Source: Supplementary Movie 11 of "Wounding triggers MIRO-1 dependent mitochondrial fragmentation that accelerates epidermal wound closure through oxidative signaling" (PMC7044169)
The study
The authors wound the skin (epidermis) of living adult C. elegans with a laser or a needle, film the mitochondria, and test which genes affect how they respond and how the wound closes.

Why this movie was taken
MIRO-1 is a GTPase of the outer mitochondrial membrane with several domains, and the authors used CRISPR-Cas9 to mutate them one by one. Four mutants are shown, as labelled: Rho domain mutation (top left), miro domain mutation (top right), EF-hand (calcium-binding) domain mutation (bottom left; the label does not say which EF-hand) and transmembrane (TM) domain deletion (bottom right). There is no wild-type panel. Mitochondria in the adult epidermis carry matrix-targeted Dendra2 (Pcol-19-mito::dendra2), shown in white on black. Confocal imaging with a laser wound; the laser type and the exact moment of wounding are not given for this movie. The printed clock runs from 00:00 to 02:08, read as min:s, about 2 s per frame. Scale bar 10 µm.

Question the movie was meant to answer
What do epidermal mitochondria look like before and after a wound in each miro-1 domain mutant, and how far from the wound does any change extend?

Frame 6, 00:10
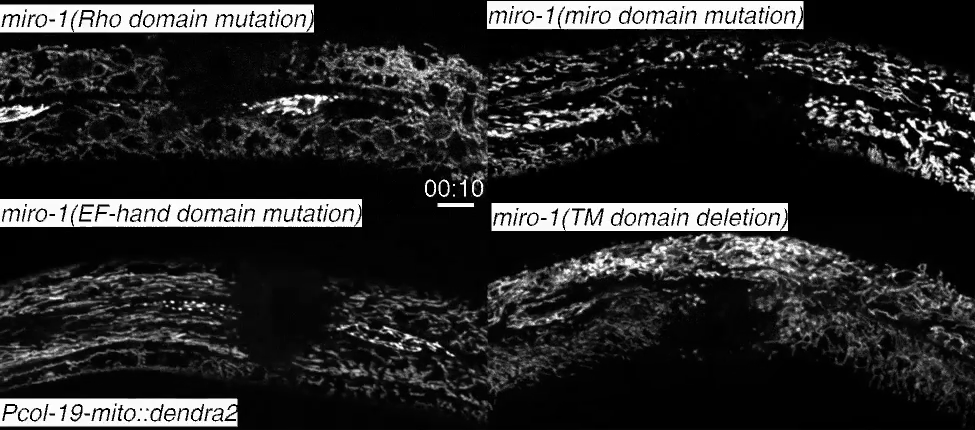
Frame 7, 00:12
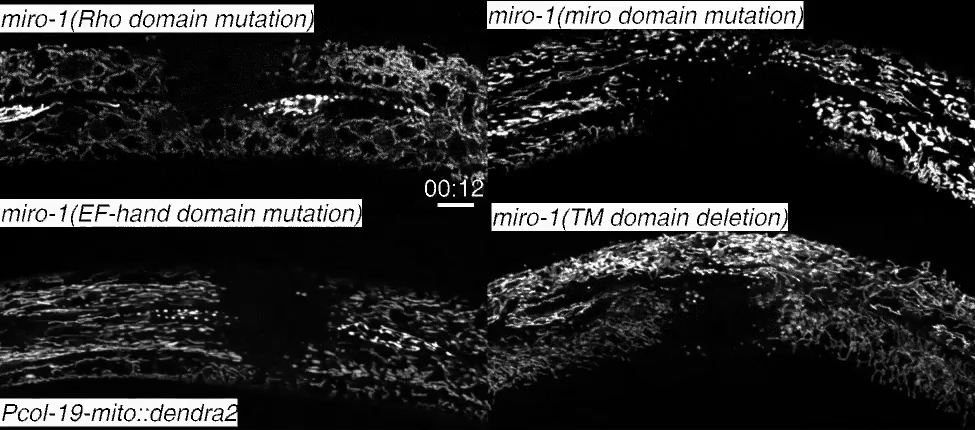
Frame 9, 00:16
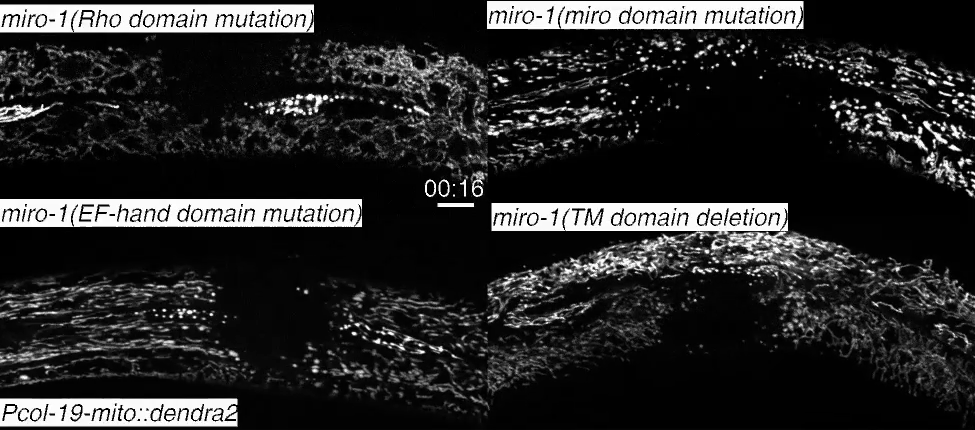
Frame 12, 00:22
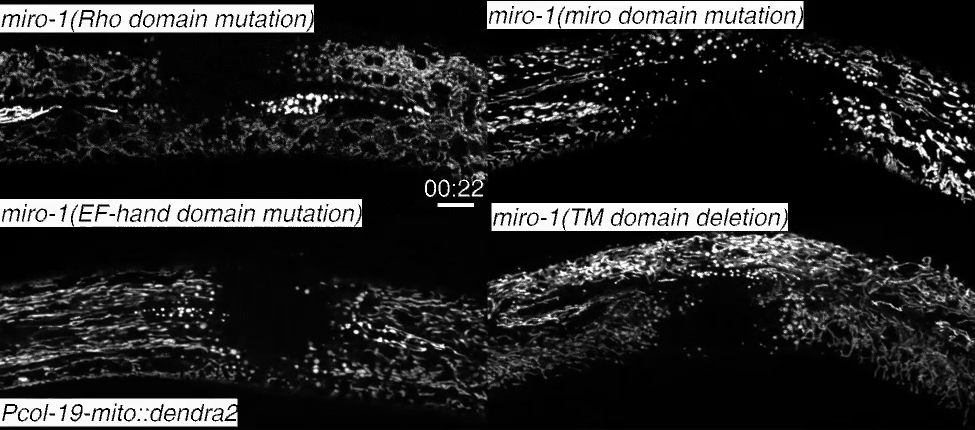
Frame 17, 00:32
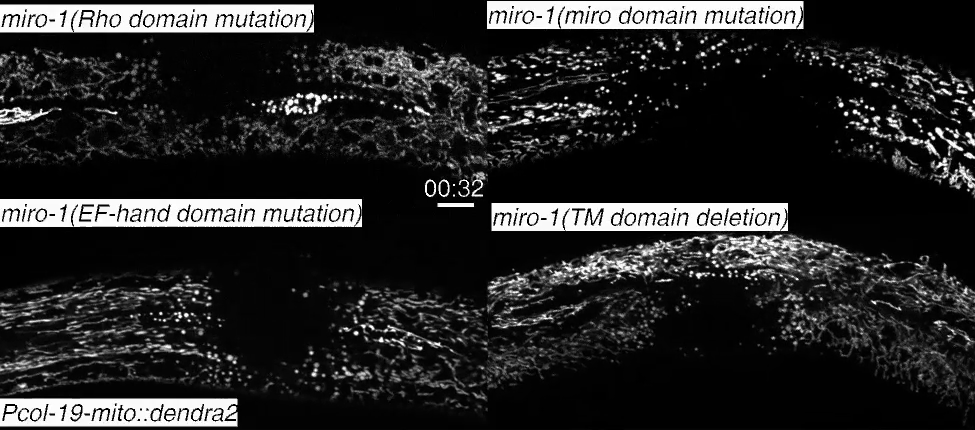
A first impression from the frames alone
Bright tubules bead within seconds and then look continuous again, while round dots beside them stay round. Seen: these tubules bead from about 00:10 to 00:22, lose their beads by about 00:32-00:42, and stay nearly continuous to 02:08, even close to the margin. Dots at similar distances never recover. Established: tubules can pearl without dividing and then recover, and calcium loading is one trigger in other cells. Inference: the wound may set off two processes in the same animal, a reversible pearling and a lasting rounding, with the mitochondrion's calibre, tethering or cell identity deciding which one wins. If so, counting all dots as fragments would overstate fission. A focus change that hides and then reveals thin links is the main alternative.

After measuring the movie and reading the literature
One bundle of wound-beaded mitochondria smooths out again
In one wounded worm with a miro-1 EF-hand mutation, one bundle of bright tubular mitochondria beside the wound became beaded within about 2-4 s and was partly to mostly smooth again 20-40 s later, while many other mitochondria near the wound became and stayed round.

Mitochondria in worm skin are long tubules that turn into dots around a wound. The source paper scores separate round or oval bodies as fragments and reports recovery by 24 h. The first reader saw one bundle in the EF-hand mutant bead and then smooth within a minute.

Two limits come first. The test that would show the tubules never divided (outer-membrane marker, z-stack, photoconverted bead) does not exist for this event. And the event did not repeat: 0 of 4 comparable bright bundles and 0 of 4 other movies show it clearly.

In this one bundle the beading is real. It lies about 10-29 µm from the wound, is smooth at 8 s and beaded at 10-12 s. All three traced strands became uneven (0.12-0.23 to 0.31-0.64). Two returned close to their starting evenness by 30-42 s; the third recovered incompletely, keeping a dim stretch. An independent shape index rose from 0.117 to 0.218 and settled at 0.158, so about 60% reversed. The opposite flank rose steadily from 0.11 to 0.29. Lasting dots at exactly matched distances were not measured one by one.

A focus change is the main rival. Against it, the two recovering strands kept their signal while links darkened, the far left stayed steady, and a round dot beside the strand looked unchanged. For it, the third strand lost about 15-20% of its signal, and the animal moves throughout. Unknown display scaling, some saturation, and a dense mesh before wounding weaken the signal argument. Links filling in place favour a connected tubule over division and re-fusion, but 2 s frames with a matrix marker cannot decide.

The two-process idea is only partly supported. A single graded response, reversible where mild and lasting where strong, fits as well. The bundle and the lasting bead row both look like midline, probably seam, mitochondria (inference), so cell identity is not an obvious cause. Trigger and role of MIRO-1 are untested, and the label does not say which EF-hand is mutated.

Reversible pearling is already established, with calcium and mechanical triggers (PMC13627768). The source says its response includes shape change, fission and swelling; Fig. 4b plots only distance, and Supp. Fig. 5f shows single before and after stills. What is left is one example beside a wound in a living worm, and a caution that early beads need not be lasting fragments.

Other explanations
1. Focus change hiding then revealing links (about 20%). For: single plane; the animal moves throughout (EF frame differences mostly 8-20); U2 lost roughly 15-20% of its signal. Against: U1 and L keep signal as links darken; far left steady; adjacent dot unchanged by eye. A local tilt is not excluded.

2. Motion blur or tracing error at frames 6-7 (about 5% as the whole cause). For: panel shift at frame 6 (difference 23), streaks, dense mesh before wounding. Against: beads persist by eye through frames 8-12.

3. Division followed by quick re-fusion (about 25%). Not excluded with a matrix marker at 2 s. Against: links fill in place over 10-30 s without beads moving together.

4. Inner-compartment constriction inside an intact outer membrane: cannot be told from pearling here.

5. One graded response instead of two processes: at least as likely. Dots nearest the wound stay, tubules somewhat farther recover. Against a simple distance rule: left dots at overlapping distances do not recover.

6. Pearling by imaging light (about 5%). Reported in fibroblasts (PMC11853634, abstract only), but here onset is at the wound frame.

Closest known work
Nearest opened: PMC13627768 (2026 review of mitochondrial pearling, opened in passages). Same: rapid, reversible beads-on-a-string, with calcium loading and mechanical force as triggers. Differs: the passages read contain no laser wound in a living epidermis, and treat Miro1 as adjacent without recorded pearling. It cites Sturm 2025 and Landoni 2026, neither found nor opened. Left as new: one bundle showing it beside a wound in a living worm.

PMC7044169 (source, opened in passages): same movie; its recovery is over hours.

Nemani et al., known only through the source supplement, not opened: Miro1 EF-hand-dependent shape transition over minutes after calcium, described there as not recovering.

PMC11853634 (not opened, abstract): pearl-necklace mitochondria from imaging light in fibroblasts.

PMC7225088 (not opened, abstract): Drp1 fission in Drosophila wound healing.

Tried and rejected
Whole-panel sharpness as a focus test: too coarse. Sequential template tracking lost lock at several frames; replaced by a rolling reference. First Hessian script failed; rewritten and calibrated. Automatic right-margin detection unusable, so margins are by eye. Last strand script stopped after U1: weakest-link values for U2 and L, bead spacing and dot axis ratio were not obtained and could not be rerun.

Search for repeats, all negative: Rho bundle 0.085 to 0.249 and stays, its tail easing only from 0.35 to 0.30; Movie 5 wild-type near midline 0.12 to about 0.35 and stays, far midline 0.16 to 0.12 to 0.16 without beading (the display brightens at frame 10); Movie 12 wild-type row 0.16 to 0.31, progressive; mcu-1 loop not clearly beaded by eye, though its index drifts from 0.14 to 0.20-0.22.

